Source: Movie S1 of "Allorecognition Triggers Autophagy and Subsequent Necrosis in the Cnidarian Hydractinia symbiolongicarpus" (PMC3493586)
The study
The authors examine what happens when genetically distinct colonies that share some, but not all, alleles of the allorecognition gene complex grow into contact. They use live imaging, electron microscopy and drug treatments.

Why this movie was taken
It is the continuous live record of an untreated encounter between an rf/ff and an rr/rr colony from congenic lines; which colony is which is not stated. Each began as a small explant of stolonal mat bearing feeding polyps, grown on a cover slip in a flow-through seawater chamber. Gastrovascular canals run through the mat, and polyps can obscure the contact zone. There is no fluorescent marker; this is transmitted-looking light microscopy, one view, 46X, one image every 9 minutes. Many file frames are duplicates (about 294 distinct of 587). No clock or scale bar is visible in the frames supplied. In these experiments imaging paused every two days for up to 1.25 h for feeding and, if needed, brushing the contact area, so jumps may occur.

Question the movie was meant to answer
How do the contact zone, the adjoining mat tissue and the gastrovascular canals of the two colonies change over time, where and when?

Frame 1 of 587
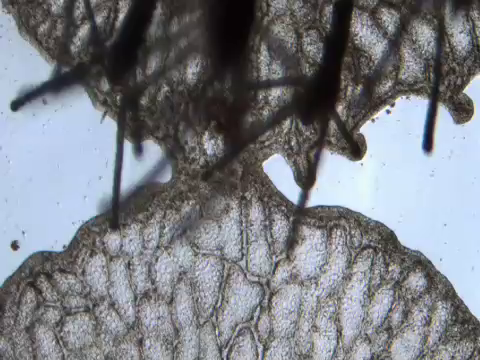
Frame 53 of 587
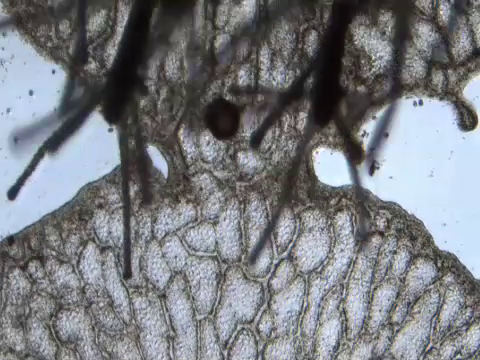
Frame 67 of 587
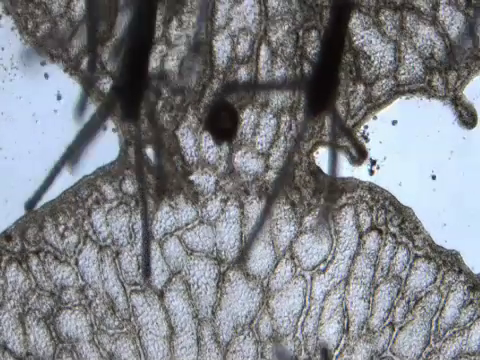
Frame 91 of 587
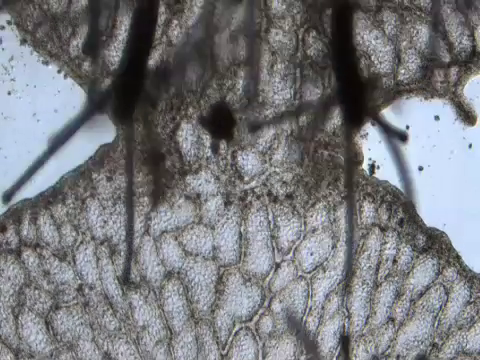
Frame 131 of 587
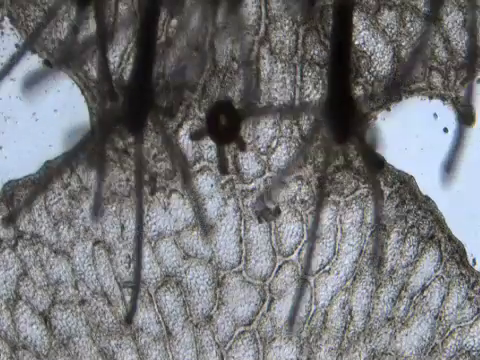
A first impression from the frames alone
The boundary forms inside lower-colony territory, with its curvature opposite to the original lower-colony front. Seen: at first contact the lower mat meets the neck as a dome bulging toward the upper colony. The bar at frame 302 and the seam at frames 453-587 bow the other way: they sag deepest toward the lower colony beneath the old neck and rise toward both flanks. Inference: rejection does not simply reopen the original contact line. Where the tissues were joined longest, upper-colony ectoderm or endoderm may have advanced furthest into the lower mat before the boundary fixed, so the seam shape would record how long each point was fused. Alternatives are one-sided death of lower tissue, or the whole mat shifting and compacting. No genotype label shows whose tissue lies between the old and new lines. Fixed landmarks were not tracked, so some of the offset may be drift.

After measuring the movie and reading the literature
Colony split copies, but misses, the joining line
In one filmed encounter between two partly matched hydroid colonies, the split ran through tissue that began in the lower colony, and its bowed shape followed the line along which the colonies had zipped together, with no sign that it went deeper where they had been joined longer.

Two hydroid colonies that share some recognition alleles first fuse and later split. The first reader noticed that the split bows opposite to the lower colony's original front and lies inside its territory, and suggested that depth records how long each point was joined.

Three tests could not be done: there is no genotype marker, no second encounter filmed from first contact, and direct tracking of the flank contact points failed. Everything below concerns one encounter.

The displacement is real at the centre. In median images, a patch that sits inside the lower colony at frame 5 is still recognisable at frame 309 and ends on the upper side of the split; a second lower patch is crossed by the first dark bar (2 of 2 checked). The view jumps at frame 197, rotating 4-6 degrees and shifting 10-15 px, less than the 60 px central offset. The bar at 302 is short and almost straight, so it does not bow as claimed. On the flanks, the same displacement is suggested only by eye.

The curvature has an ordinary explanation. Fusion zipped outward and the open notches climbed both flanks from y about 170 to about 105-130 by frame 125. The line of meeting was therefore U-shaped long before the split. Corrected for the jump, its curvature is -20.3, against -20.0 for the final seam and +21.8 for the frame-5 front. Comparing seam with dome mixes two different lines.

Measured from where each stretch actually joined, the gap is 66 +/- 9 px at 13 points, with no trend with time of joining (rho 0.10, p 0.75), nor with nearest distance or either side alone. Other assumed rotations keep that result but widen the gap range to 41-102 px, and a dark join-like line at frame 205 gives about 37-65 px by eye. So the absence of an age trend is better supported than a uniform shift. The points are few and not independent.

The cause of the offset is untested: canal layout, cell exchange and early one-sided death all remain. The bar appears at its final central depth (243 at frame 302, 242 at 587), which argues against a split that migrates from the old line.

The source paper already reports separation displaced toward either colony, by up to 103 um; it does not analyse the seam's shape. Movie S3 splits along a nearly straight band with no visible shift, but its first contact is not filmed. Movie S2 traces this same encounter. The next step is to compare seam and zipper line in the authors' other replicates, with one colony labelled.

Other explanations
1. Depth records contact age (first reader). For: the seam is deepest under the oldest contact, and depth from the frame-5 margin peaks there. Against: measured from where each point joined, 0 of 2 sides and neither distance measure shows a trend. About 10%.
2. Stage drift as the whole explanation. For: a real rotation and shift at 197. Against: 2 of 2 central lower areolae are overrun or left above the seam, a comparison that does not depend on the frame. About 3%.
3. One-sided death or retraction carrying a split down from the old line. For: dark tissue and lost areolae along the seam after about 340; Fig. 2B shows necrotic cells mainly on one side of the contact point. Against: the bar first appears at y about 243 at 302 and the seam there is at 242 at 587. About 15% as source of the offset; an unseen earlier death is not excluded.
4. Split site set by canal layout. For: the paper says splits start between canals parallel to the contact zone, and the bar forms between lower areolae. Against: does not by itself give the whole curve. About 40% as contributor.
5. Cell exchange across the fused zone. Untested, no marker. About 30%.
Numbers 3-5 can coexist with the inherited shape.

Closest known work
PMC3493586 (source, opened in full): nearest. Same encounter; reports separation points displaced toward either colony by up to 103 um. Left over as new: the seam's curvature matches the contact locus and its offset shows no trend with contact age, in one encounter. PMC3276163 (opened, passages only): transitory fusion and its genetics, no seam geometry in those passages. PMC7098123 (opened, passages only): review citing stem-cell migration in chimeras and grafting of transgenic cells; bears on the cell-exchange rival. PMC10234598 (abstract opening only, not opened): transplanted i-cells followed in recipients. PMC6004106 (abstract opening only, not opened): ascidian chimeras whose zooids retreat from fusion zones before fission. Seven searches gave nothing closer; older non-open Hydractinia papers were out of reach.

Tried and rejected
Optical-flow chains over 73 short median images: usable for inner landmarks to about frame 317; notch points stuck to the moving water edge or left the field, and late lower tracks are unreliable, so a rigid correction was used. That similarity fit itself has only 22-23% inliers over the whole field (42-58% within regions for 189-205) and regional rotations of 4.3-6.2 degrees, hence the sensitivity test. Regional phase correlation gave inconsistent drifts because of rotation and growth. First flow run returned no output. Left notch not found after frame 245. No micrometre scale could be fixed, so 60 px cannot be compared with 103 um. 'Uniform offset' was tried as a headline and narrowed to 'no trend with age'.

